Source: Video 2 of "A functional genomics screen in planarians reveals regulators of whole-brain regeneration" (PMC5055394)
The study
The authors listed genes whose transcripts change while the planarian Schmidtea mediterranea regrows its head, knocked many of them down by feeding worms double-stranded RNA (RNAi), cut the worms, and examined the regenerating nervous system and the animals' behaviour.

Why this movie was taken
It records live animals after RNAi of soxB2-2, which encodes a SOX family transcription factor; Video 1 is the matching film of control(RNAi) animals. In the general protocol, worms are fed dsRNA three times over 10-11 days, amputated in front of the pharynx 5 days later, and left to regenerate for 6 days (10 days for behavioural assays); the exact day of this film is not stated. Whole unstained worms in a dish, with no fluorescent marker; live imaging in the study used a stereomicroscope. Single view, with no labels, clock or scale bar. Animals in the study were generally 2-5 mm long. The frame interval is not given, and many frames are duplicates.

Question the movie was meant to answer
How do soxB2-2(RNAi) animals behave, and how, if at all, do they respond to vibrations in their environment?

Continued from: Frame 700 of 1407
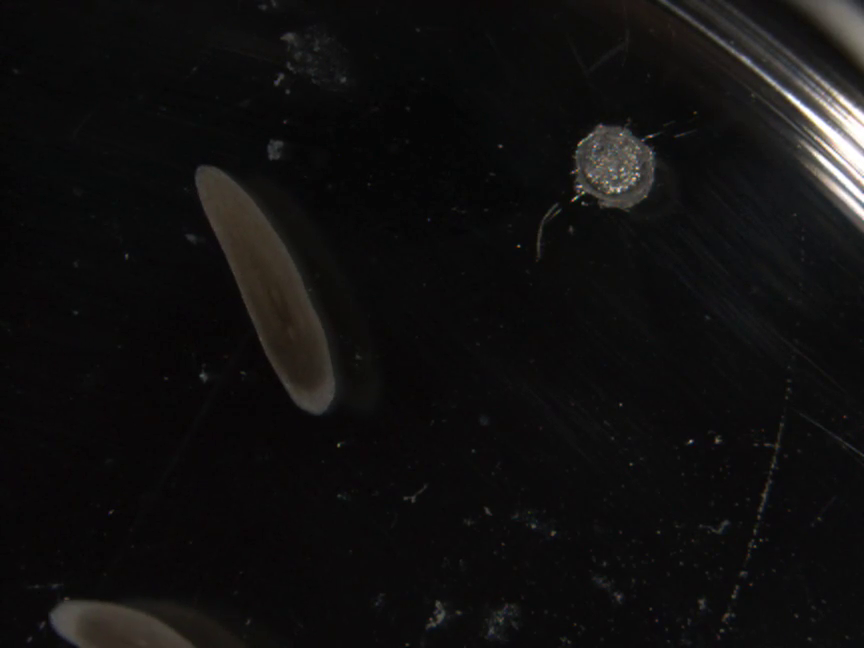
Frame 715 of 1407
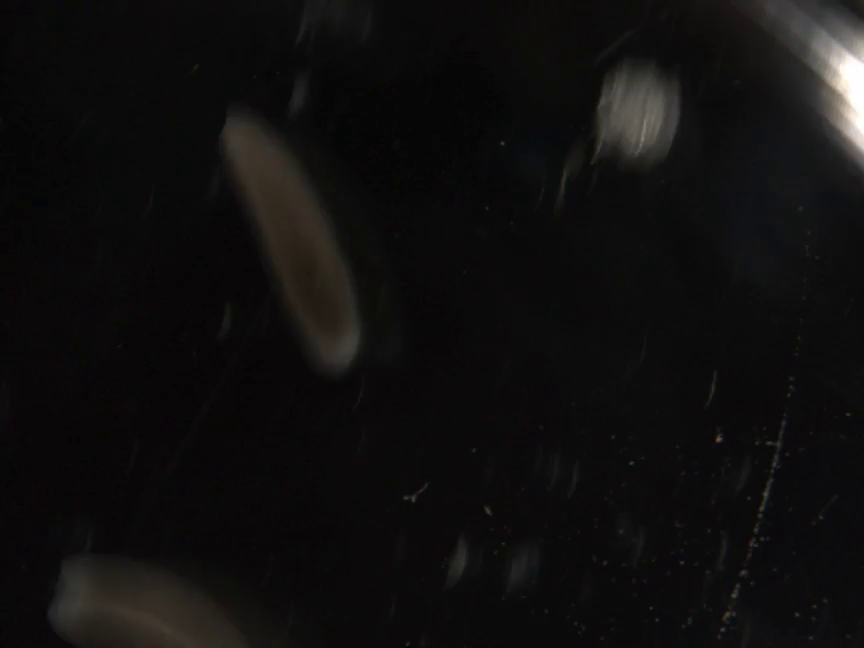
Both worms are probably receiving a new mechanical stimulus, and neither has yet made a clear startle contraction. After a brief pause with only slight displacement, the first worm is carried abruptly by about one-fifth of its length, obliquely sideways and toward its tail, against its own gliding direction. Loose debris travels almost as far in the same direction while the scratch stays put, so this is another push of the dish rather than a burst of ciliary gliding or an escape.

The first worm stays extended and narrow, so its longitudinal muscle has not been strongly recruited; its slightly greater apparent length fits blur along the body. The second worm's cap looks blunt and squared, but the push runs across its body and would smear a tapered tip this way, so head retraction cannot be inferred.

This begins the second worm's first visible test. The early lack of response agrees with impaired vibration sensing or transmission after soxB2-2 knockdown, but delayed contraction remains possible.

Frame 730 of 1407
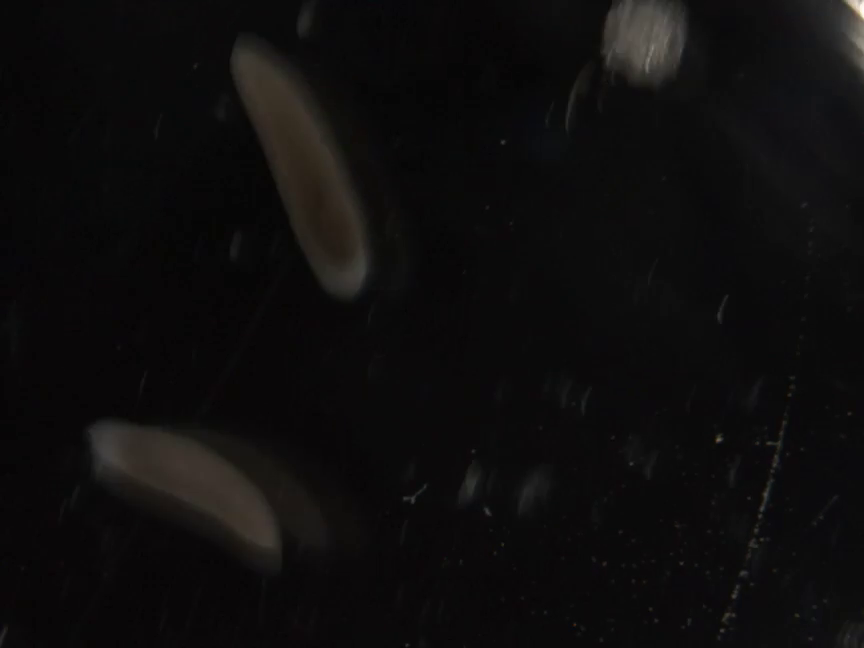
Both worms are meeting a continuing jolt, and neither shows a clear startle contraction, though the second is now being swept farther than the dish moves. The first is carried tail-first by over a quarter of its length in two quick steps, and loose debris moves the same distance, so this is passive transport. Its 2-3% apparent shortening accompanies easing blur, without the broadening expected from strong longitudinal contraction.

The second worm moves about twice as far as nearby debris, largely across its own body axis. Ciliary gliding would drive it along that axis, so it has probably lost grip on its mucus, or was higher in the water or on the surface film, and is being carried by flow. Its whole body is now visible, gently arched and elongated, and its cap tapers again as blur eases, so head retraction is unlikely. Without an earlier full view, mild shortening cannot be excluded. A second worm failing to contract obviously modestly supports impaired vibration sensing or transmission after soxB2-2 knockdown.

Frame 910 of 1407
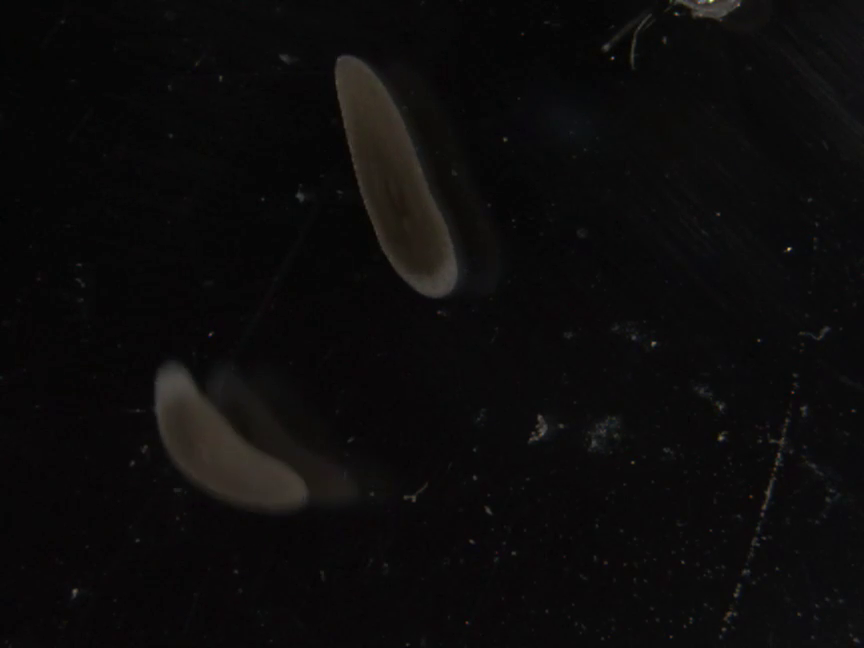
The dish slides on slowly and then rests, and both worms end up slightly shorter than an undisturbed worm, without a startle. The first worm keeps gliding: once the loose debris stops, it advances about one-sixth of its length head-first in even steps. Compared with just before the jolt, however, it is now about 5% shorter and 7% broader. The change builds up gradually and holds once the view is sharp, so its longitudinal muscle has probably contracted weakly. In the control film, comparable pushes make worms shorten by roughly a fifth.

The second worm rocks back and forth across its own axis in swings of decreasing size, long after the debris has settled and while the first worm does not rock at all. It is therefore probably held at the surface film, or otherwise off the bottom, and carried by sloshing water. Its arch then reverses, and the pale head swings toward the newly concave flank. The bend deepens as the rocking fades, so longitudinal muscle on that side is probably shortening to steer, although flow may have started it.

Measured along the curve, the second worm loses about 7% of its length, partly before the bend is deepest, so some real shortening is likely. Vibration responses after soxB2-2 knockdown thus look weak and slow rather than wholly absent, while muscle can still bend the body.

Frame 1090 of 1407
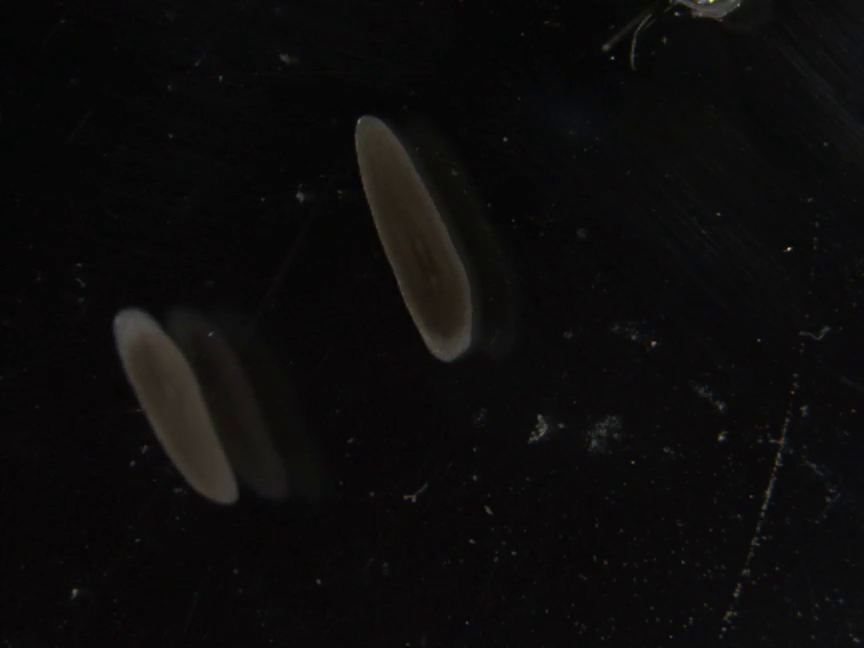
Both worms are gliding with the dish at rest, and the second is releasing the bend it made after the jolt. Its pale head goes forward while the tail swings into line behind it, so the arch becomes a nearly straight body. The longitudinal muscle on the concave flank is probably relaxing. The worm's ends move apart mostly through unbending, but its length along the curve also recovers by about 7%, so the earlier shortening included a mild, reversible contraction as well as curvature.

The second worm first sways slightly backward and recovers while debris and the first worm are unaffected. This is the last of its rocking and again suggests it is at the surface film or off the bottom. It then advances by about one-third of its length, increasingly along its own axis, as expected if cilia rather than residual flow now drive it.

The first worm covers about a quarter of its length, turning only a few degrees, and stays about as short and broad as after the jolt. No delayed strong contraction follows the second jolt in either animal, consistent with reduced vibration responses and intact locomotion after soxB2-2 knockdown.

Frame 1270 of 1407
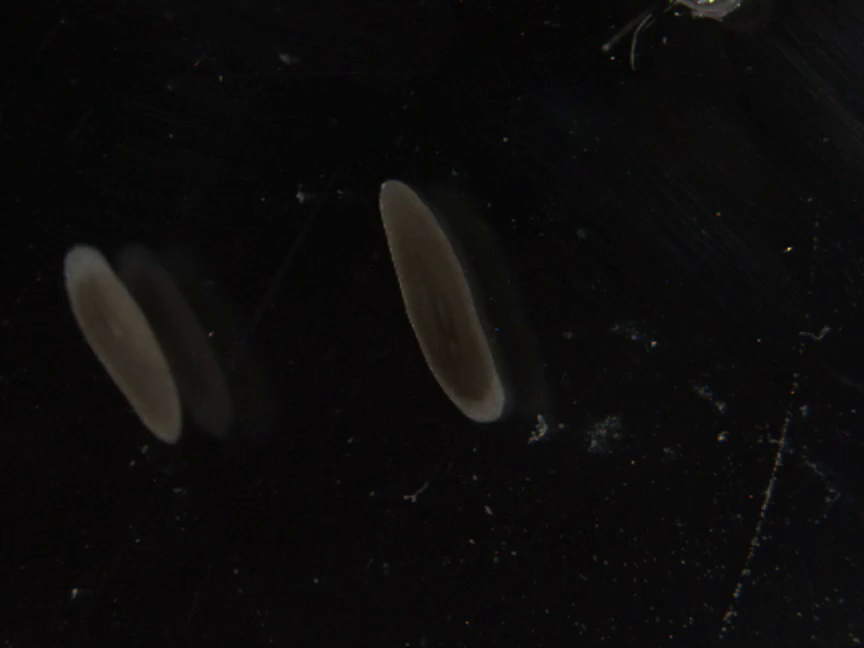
Both worms keep gliding undisturbed, each in the direction of its own pale head. The heads point in nearly opposite directions, so no common current could carry both, and ciliary propulsion remains the best explanation. In even steps, the first worm advances by a little over a quarter of its length and the second by about a third. Body lengths hold steady, with no peristaltic waves.

The first worm's head veers a few degrees, probably through small left-right differences in longitudinal-muscle tone. The second stays nearly straight and no longer sways, so its post-jolt bend was transient. Its path lies only about ten degrees off its axis, leaving little room for residual flow. The two worms' faint mirror images have similar offsets, so the earlier idea that the second is much higher in the water is less secure.

The debris stays still, so this calm adds support for spared locomotion after soxB2-2 knockdown but no new test of vibration sensing.

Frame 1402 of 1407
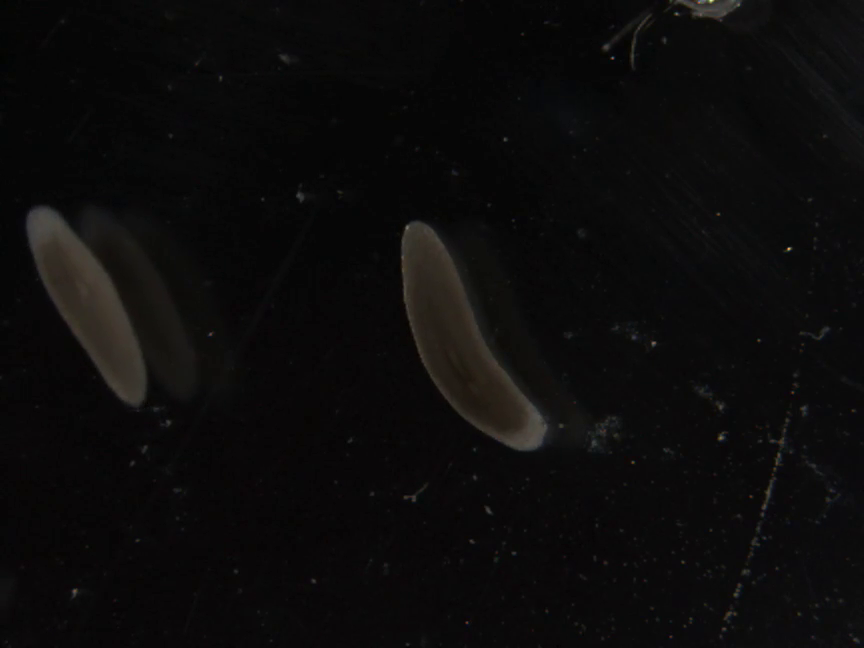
The first worm steers into a sharper turn while gliding, and the second keeps gliding nearly straight. As the first worm's pale head swings by roughly 25-30 degrees, its body bends and its tail follows, while length along the curve hardly changes. Longitudinal muscle on the concave flank is probably shortening as ciliary drive continues, so knockdown animals can still make strong one-sided bends without any recent jolt.

The turn begins before the head reaches a debris clump; the head then slides over it without pausing or withdrawing. The turn could be chemosensory or spontaneous, and light contact is not a test of vibration sensing.

Both worms advance by about a fifth to a quarter of a body length. The second passes off fixed debris, but its path lies about 15 degrees off its axis, so slight sideways drift is less firmly excluded than I suggested.

With no new jolt, the film nears its end with locomotion and steering spared after soxB2-2 knockdown. The lack of any strong contraction to either jolt, against the clear shortening of worms in the control film, fits impaired vibration responses.

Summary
Two regenerating planarians use ventral cilia, inferred rather than resolved, to glide, while body-wall muscle sets their posture and steers. Each leads with a pale, unpigmented cap, probably the head rebuilt from neoblast progeny. No frame interval is given, so times are frame numbers.

From 1 to 214, the first worm glided evenly head-first, lengthening slightly as it straightened. Between about 214 and 370, repeated dish pushes carried it and the loose debris tail-first. In sharp views its length stayed within about 1% of the pre-jolt value, and it kept gaining on the debris at about its earlier pace, so gliding never stopped. It lengthened by a further 4% by 541; a second worm had entered by then.

A second jolt, from about 700 to 800, again carried the first worm mostly tail-first, and moved both without a startle. The first worm then became gradually about 5% shorter and 7% broader (by 910) but glided on. The second rocked back and forth in the sloshing water, lost about 7% of its length, bent (910) and recovered (by about 1090). Both glided on to 1402, when the first turned sharply. Cilia-driven locomotion and one-sided muscle shortening therefore work after soxB2-2 knockdown, while the vibration response is much reduced.

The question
Undisturbed soxB2-2(RNAi) worms glide smoothly and steer (frames 1-214, 400-700, 910-1402). When the dish is pushed, taken here as the vibration stimulus, they show no measurable contraction to the first jolt and only a weak, slow shortening of about 5-7% around the second. In the control film, worms in the same kind of dish, moved by comparable steps, shortened visibly: brown bodies contracted by roughly a fifth, one by up to about 30%, and slowly re-lengthened. The contrast supports reduced sensing of vibration or reduced coupling to longitudinal muscle.

Other work gives a candidate route. S. mediterranea normally contracts to vibration, and a planarian SoxB gene, soxB1-2, controls ciliated mechanosensory neurons needed for it (PMC12626421, PMC11448475). This film cannot show whether soxB2-2 acts in those neurons. Stimulus strength is not calibrated, blur could hide a brief twitch, and only two worms are seen.

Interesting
1. Some responsiveness may remain. The first worm's shortening with broadening persisted after the second jolt, and the second worm's shortening reversed. Residual gene function, surviving neurons or a direct muscle effect could explain this, and so could unrelated changes of posture. Confidence is moderate for the change and low for its cause. Calibrated taps with length traces in many control and RNAi worms would decide.

2. The second worm rocked across its axis long after the debris had settled, while the first did not. It was probably at the surface film or otherwise off the bottom, so it met flow differently; weak mucus or adhesive grip is less likely but possible. Side-view imaging would settle its position, and detachment under calibrated flow would test grip.

3. The first worm turned by roughly 25-30 degrees near a debris clump, and its head slid over it without withdrawing (by 1402). Chemical cues may have guided the turn, while light touch may be ignored or simply harmless. The behaviour is clear, but its cause is uncertain. Calibrated head touch and food-gradient assays could separate these senses.

